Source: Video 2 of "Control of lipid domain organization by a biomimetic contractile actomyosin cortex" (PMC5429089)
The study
The authors build a cell-free "minimal actin cortex", a layer of actin filaments anchored to an artificial membrane containing coexisting lipid phases, and test how actin binding and myosin activity relate to the lateral organization of the lipid domains.

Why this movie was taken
It is one of several recordings of the supported bilayer (DOPC:DPPC:cholesterol 1:2:1, on mica) with myosin filaments and ATP added. Biotinylated actin filaments are attached through neutravidin to a biotinylated lipid. Left panel: DiD, which marks the liquid-disordered (Ld) phase bright; the liquid-ordered (Lo) phase is dark. Middle: actin filaments labelled with Alexa-488-phalloidin. Right: merge, DiD red and actin green. TIRF microscopy, 5 s between images, 124 images, 10.3 min in total; the file holds 247 frames, so most images appear twice. No clock is printed, and the delay after adding myosin is not stated. Scale bar 10 µm.

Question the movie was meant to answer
What happens to the actin layer and to the lipid domains over time in the presence of myosin filaments and ATP, and are any changes in the two related in space and time?

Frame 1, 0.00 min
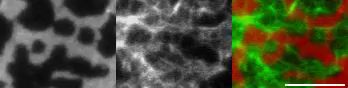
This is a stripped-down cell cortex: a phase-separated bilayer carrying actin filaments on biotin–neutravidin anchors, with bipolar myosin filaments and ATP supplied. Saturated DPPC and cholesterol pack into Lo domains, which exclude DiD, while unsaturated DOPC dominates the fluid Ld phase around them. Line tension favours round domains and fewer boundaries. Myosin is unlabelled, so its work must be read from actin. In similar reconstituted cortices, its heads slide filaments, and buckling and breakage turn that sliding into contraction. The test is whether those forces pass through the anchors and move, deform, split or merge domains.

At the start, the actin is a continuous but uneven meshwork, with few distinct bundles and no compact foci, so large-scale contraction is not evident here. The filaments mostly cover Lo domains, and several actin-poor holes, including the close-up's, lie over Ld. This suggests that the anchor lipid prefers Lo, which would give actin a direct grip on those domains. Some dense actin also spans Ld between neighbouring domains, potentially coupling them mechanically. Small Lo domains, about 2–4 µm across, are nearly round, whereas the large lower one is lobed. It has not relaxed to a circle, perhaps because actin or friction with the mica restrains it, or because domains recently merged.

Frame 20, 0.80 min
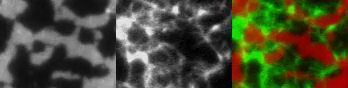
Myosin is now probably contracting the actin layer: the fairly even meshwork coarsens steadily into dense patches joined by strands, while the gaps between them widen. A short bundle near the upper edge compacts into a spot, and diffuse actin over the upper-left lobe of the large lower Lo domain gathers into a thick band, leaving Lo below it nearly bare. This pairing of local gain with nearby loss favours inward transport over bleaching, although myosin-driven breakage or detachment may also open the gaps.

The first lipid change comes beside the round small Lo domain near the upper right. The Ld finger between it and its large Lo neighbour thins at its root, leaving a nearly isolated Ld spot by about 0.7 min, so the two Lo domains are starting to join around it. A short actin bundle brightens at that root; its anchors may be drawing the Lo edges together, though line tension could pinch off so thin a finger unaided. Other small Lo domains become only slightly less round, so any pull on them is still weak. Actin thins over the central Lo domain, so some filaments must slide, drag their anchors out or detach.

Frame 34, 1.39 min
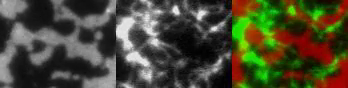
Contraction has passed from coarsening the mesh to condensing it into foci. The thick actin band over the left lobe of the large lower Lo domain draws in its legs and shortens into a compact mass. Diffuse actin beside the nearby Ld hole gathers into a second focus, most quickly after about 1.2 min. A thin strand emerges between the two at about 1.1 min and is still there at the end, a mechanical link that could carry tension from one mass to the other. Nearby growth and loss again argue against bleaching alone.

The lipids respond more modestly, mainly by closing narrow Ld necks. Near the upper right, the Ld spot loses more of its link to the Ld band above it, beneath the actin bundle there, so the small Lo domain becomes part of its large neighbour. Another Ld neck thins where the actin mass on the left draws in. In the large lower domain, the narrow Ld inlet shortens and leaves a small separate Ld spot, so the flanking Lo arms have closed together. Contracting actin may be drawing these Lo edges together, but line tension could also pinch off such channels.

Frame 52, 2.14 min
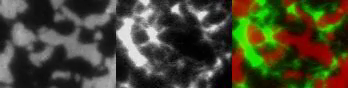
Myosin contraction is now joining neighbouring actin masses and tightening the network between them. The compact mass on the left lobe draws in the looser patch below it within about 15 s, then fuses with the mass above; by about 1.8 min they form one thick bar. The second focus sharpens into a node with radiating arms, while the surrounding mesh thins. The strand linking node and bar brightens about twofold, as expected if the bundle gathers filaments while it is pulled from both ends.

The clearest lipid response lies under these structures. The Ld neck beneath the node narrows until the Lo above nearly meets the small Lo domain below, with a thin bridge of Ld probably still between them. The Ld channel beneath the bar also narrows, leaving the Ld patch between rounder and almost isolated. This match in place and time supports anchored actin pulling Lo domains together. Line tension probably helps close the necks and round the patch, and could complete any fusion once the gap is small.

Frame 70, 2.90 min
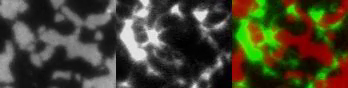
Myosin contraction has slowed from joining masses to compacting them. The thick actin bar retracts steadily from its lower end, by about 1.3 µm, and that end becomes blunt and swollen. The bar is too bright to show how much actin it gains or loses. Meanwhile, the node and bar draw slightly closer, and the strand between them thickens and brightens, especially after about 2.6 min. This fits a bundle recruiting or overlapping more filaments under tension. Below the node, haze resolves into thin, curved strands between emptier areas.

The lipids rearrange beside these structures. The Ld neck beneath the node closes at about 2.5 min, so the Lo above now joins the small Lo domain below; within the next 20 s the Ld channel beneath the bar closes too. The Ld patch caught between bar and node is thus cut off on both sides, and it narrows and lengthens parallel to the bar. Line tension alone would make it rounder, so the anchored Lo on both sides is probably being drawn in, squeezing it. The Ld crescent below becomes notched but stays in one piece.

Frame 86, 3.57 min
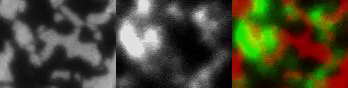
Myosin contraction has slowed to tightening structures that already exist. Up to 3.45 min the bar's lower end retracts a little further, the node loses some radiating arms, and the strand joining node to bar persists, becoming more continuous. A finer strand also spans the Ld patch between them, giving bar and node a second possible link. The actin blur at 3.57 min is almost certainly focus loss, since the DiD boundaries stay sharp; it should not be read as disassembly.

The lipids change more, and here it is Ld that reconnects. The squeezed Ld patch extends downward beneath the strand, and its gap to the Ld crescent fills until they appear joined by about 3.4 min, pinching the Lo passage between them. Its upper tip likewise regains a link with the Ld region above the bar. Near the upper right, an Ld arm grows from a junction toward the isolated Ld spot, beside an actin tail that runs down from the focus. Contraction can therefore rearrange both phases: drawing anchored Lo inward probably displaces fluid Ld along the actin, and line tension may then complete the Ld connections. Boundary fluctuation could also close such small gaps, so their location beside tense actin is supportive, not decisive.

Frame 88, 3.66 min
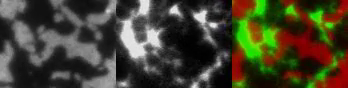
Refocusing confirms that the actin layer never disassembled: within one 5 s image step, far too fast for a network to rebuild, the bar, the node and the strand joining their lower sides return in nearly the same arrangement. The finer strand across the squeezed Ld patch is also still there, about as distinct as just before focus was lost, so node and bar keep both links. Actin wraps around the patch on three sides and leaves its interior poor in filaments, as expected if the anchors hold it mainly on Lo.

The lipids do not visibly change in this step. The Ld passage between patch and crescent stays open, so the Lo between them remains pinched off. The Ld knob beside the node keeps a shallow neck to the main Ld region, and any sharpening is too small to separate from normal edge fluctuation. That both layers match across the gap shows that neither rearranges much within about 10 s at this stage.

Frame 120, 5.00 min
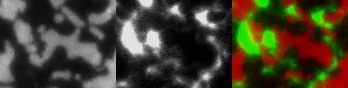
Contraction continues, and the Lo domains under it are now reconnecting. The focus near the upper right starts with a long actin tail running down across an Ld junction. Just before 3.9 min the tail parts within one 5 s step, as a bundle under tension would: the end of the lower piece gathers into a brighter knot, and that piece later forms a curved strand reaching the lower-right band. Within seconds the Ld junction beneath it also parts. The diagonal finger separates from the Ld arm, which has joined the small Ld spot to make a strip, and the small Lo domain beside them connects with Lo at the focus. The tail probably pulled anchored Lo together across the thin Ld neck, with line tension completing the split, although the neck could have pinched off by itself.

Elsewhere, the node loses its arms and becomes compact, its strand to the bar shortens and thins, and the bar's lower end retracts by under 1 µm. The actin mass above pulls back, weakening its link to the bar. The Ld patch between bar and node keeps its place while its link to the crescent fills out, so local forces are nearly balanced or friction is limiting movement.

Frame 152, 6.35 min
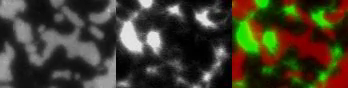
Myosin contraction has become local, with isolated actin pieces pulling themselves in. The upper part of the curved strand, cut off from the upper-right focus since its tail parted, draws downward. It first broadens into a loose patch, then compacts between about 5.7 and 6.1 min into a bright focus that stays joined to the lower-right band. Space opens behind it as the focus brightens, so filaments are probably being transported toward the end that is still held.

The strand from node to bar dims gradually after about 5.3 min until at most a faint bridge is left by 6.35 min. Such a slow fade suggests that filaments slide out of it or detach a few at a time, without a single snap. The bar shortens slightly, from about 6.1 to 5.7 µm.

The lipids barely respond. The Ld lobe and strip beside the collapsing strand nearly keep their outlines, so its filaments probably slid or shed anchors. The Ld patch between bar and node does not visibly spring back either; friction, remaining anchors or completed lipid rearrangement may hold its shape. Actin movement therefore does not always move domains.

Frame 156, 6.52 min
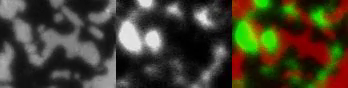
The membrane and actin layer are almost at rest over these 10 s, with no clear new contraction or domain merger. DiD blurs at 6.43 min, but the Ld and Lo domains return by 6.52 min with nearly the same outlines, so this was focus loss and not lipid mixing, which would not reverse so exactly. Actin is softer in the current image, so the rounder node, the shorter prong on the upper-right focus and the fainter link above the bar cannot safely be read as retraction or filament loss.

The Ld patch beside the bar still has not sprung back since the strand from node to bar faded. It remains elongated, joined to the crescent through a beaded chain with narrow necks. Line tension would tend to pinch or round such a chain, so its persistence suggests that mica friction or remaining actin anchors on the flanking Lo slow relaxation, though 10 s is too short to separate them.

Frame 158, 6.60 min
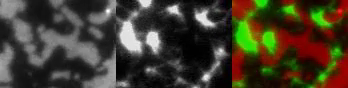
The actin layer is still anchored and shaped by the lipid pattern. Its focus returns in this one 5 s step, so the sharper outlines are recovered detail and not new contraction. They settle what the last note left open: a thin strand still links the bar to the mass above, and the upper-right focus keeps its prong. The node is not a relaxed round blob but tapers downward into the Lo wedge between the arms of the beaded Ld chain.

Compacted actin still follows the domains: about four fifths of the brightest actin lies over Lo, and the upper-right focus curves around the end of an Ld lobe. This suggests its anchors still hold mainly to Lo. The match is not perfect, since bar and node each overlap Ld along part of one side, where packed filaments may hang over the boundary without anchors of their own. No clear strand crosses from node to bar.

The domains keep nearly the same outlines, with no clear merger or split. The DiD spot on the upper-right lobe, present since the start, jumps in brightness; it is probably a dye-rich particle or vesicle and not a new domain.

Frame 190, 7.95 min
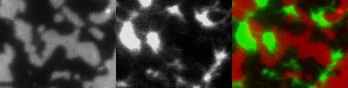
Local contraction continues most clearly at the lower-right band. The focus at the band's upper end draws down toward the strand holding it. The faint stretch between them fills in by about 7.1 min, and focus and strand become one stout, angular mass by about 7.5 min, then barely move. Myosin probably slid filaments toward the anchored strand until crosslinking, crowding or anchors stalled it. The bar is also still creeping inward, shortening from about 5.6 to 5.2 µm at constant width, which fading alone would not produce, while the node nearly keeps its size and place.

The domains mostly relax their edges. The beaded Ld chain below the bar becomes a smoother strip as its narrow necks fill, as line tension would favour once they widen; this weakens my suggestion that friction or anchors were holding the beads in place. Lo also gains ground beneath the stationary node, which loses about half of its overlap with Ld. Anchors gathered there may favour Lo, or the boundary may simply be settling. Near the contracting band, a small Ld protrusion shrinks towards a spot. Inward-drawn Lo could squeeze it, but line tension alone could too, so any actin effect there is uncertain.

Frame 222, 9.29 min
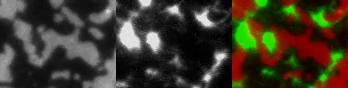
The actin layer has nearly stalled, and what contraction remains is slow. The clearest change is in the faint three-armed patch below and beside the node, which gathers its long side arm into a more compact, brighter body by about 9.0 min. Residual myosin could be sliding these few filaments together, though drift on mobile anchors could also produce so small a step. The paired foci nearby keep a spacing of about 1 µm, so they are not being pulled together. The bar still creeps, shortening from about 5.2 to 4.8 µm, mostly before 8.6 min.

The node keeps its shape and the upper-right focus changes little, so they are probably jammed, or balanced by crosslinks, anchors and friction; ATP depletion is another possibility that actin alone cannot exclude.

The domains also keep their arrangement, with no clear merger or split. The Ld strip beside the bar stays filled along its length, so the earlier smoothing looks like lasting relaxation, with only slight waviness at its edges. Lipid reorganization has thus become quiet along with large-scale actin contraction, which supports coupling without proving it.

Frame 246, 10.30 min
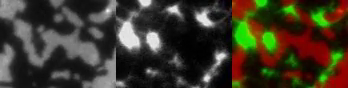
The actin layer has reached a contracted, nearly stationary state, and the lipid domains have settled with it. Over this last minute the bar, node and upper-right focus keep their positions, and the bar's shortening has almost stopped. The node's lower tip becomes slightly blunter, at most a small local retraction. The three-armed patch stays compact and the paired foci below the node do not merge, so the patch's earlier gathering did not lead to further contraction. Only faint haze spans node and bar, with no strand re-forming. Jamming, balanced tension or spent ATP would all look like this.

The Ld and Lo domains show no clear merger or split. The Ld strip beside the bar remains a continuous strip, and domain edges still flicker slightly. The bilayer therefore remains fluid at its edges while its larger pattern persists, without springing back.

Across the movie, the clearest domain rearrangements came during strong contraction and beneath moving actin, supporting force transfer through Lo-favouring anchors. The total Lo–Ld boundary grew by about 10% by 2.7 min and did not shrink back, the opposite of what coarsening by line tension alone would do. Later contraction at the lower-right band barely moved lipids, so coupling is partial, and there is no myosin-free recording here to prove the cause.

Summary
This minimal cortex links a fluid, phase-separated bilayer to a contractile actin layer through biotin–neutravidin anchors. Actin lies mainly over Lo, so its movement can pull on those domains while line tension rounds and merges them. Unlabelled myosin filaments, supplied with ATP, probably generate the force by sliding, buckling and breaking filaments, as in similar membrane-bound cortices (PMC3545444).

At 0 min, an uneven meshwork covers mostly separate Lo domains within connected Ld. By about 0.8 min the mesh coarsens and a first Ld finger near the upper right is pinching off; by 2.1 min actin has condensed into a thick bar, a node and smaller foci. From 2.1 to 2.8 min the Ld necks beneath node and bar close, joining Lo, and the Ld caught between is squeezed; by about 3.4 min that Ld reconnects along a new path. Just before 3.9 min an actin tail parts, and the Ld junction below it parts within seconds as Lo reconnects. After about 5.3 min the node–bar strand fades. Local clusters contract until about 7.5 min, with little lipid response, while the bar creeps on slowly. Both layers then nearly stall, and the domains remain irregular.

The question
The movie answers partly. The change over time is clear: actin goes from mesh to foci between 0 and 2.14 min, Lo domains join from about 0.7 min on, and by 5.00 min Lo is almost one connected region around separate Ld pieces. The 10.30 min frame shows both layers nearly at rest.

The changes are related in time. The share of the membrane switching phase per 30 s is about 2.5–3.7% during strong contraction and about 1.5–2% after 7 min. Two other recordings of the study, Videos 1 and 3, begin with still actin and quiet domains (about 1.3–1.7%) and rise to about 2.7–3.5% as actin contracts. They are also related in space: Ld necks close under the node and bar, and a junction parts beneath the breaking tail. The Lo–Ld boundary lengthens by about 10% at constant Ld area, which coarsening alone would not do. This supports force transfer through anchored Lo. Causation remains unproven: myosin is unlabelled, and there is no myosin-free or ATP-free recording.

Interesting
1. Connectivity largely inverts: about seven Lo pieces become one, while Ld goes from almost wholly connected to about nine pieces, the largest holding roughly 60% of it. In the larger field of Video 1, Lo pieces also fall, from 16 to about 4, while Ld pieces rise from about 40 to nearly 60. Contraction might switch which phase permits long-range diffusion. I am fairly sure of the change, less of its cause. FRAP and blebbistatin controls would test it.

2. Irregular domains persist to 10.30 min, without springing back after the node–bar strand fades. Friction with mica, residual anchors or low line tension could hold them. Persistence is clear; the mechanism is a guess. Severing actin, or repeating the experiment on a softer or cushioned support, would separate these explanations.

3. Actin leaves much of Lo nearly bare, and late contraction at the lower-right band barely moves domains. The node also sits about half over Ld at 2.1–2.9 min, so tightly packed actin can override its preference for Lo. Filaments may slide past or shed anchors, making coupling depend on anchor density or on which phase the anchor lipid prefers; changing that lipid reverses the actin–domain match in a related membrane without myosin (PMC3957580). I am moderately confident of this partial uncoupling. Tracking labelled neutravidin while varying the biotinylated lipid would test it.

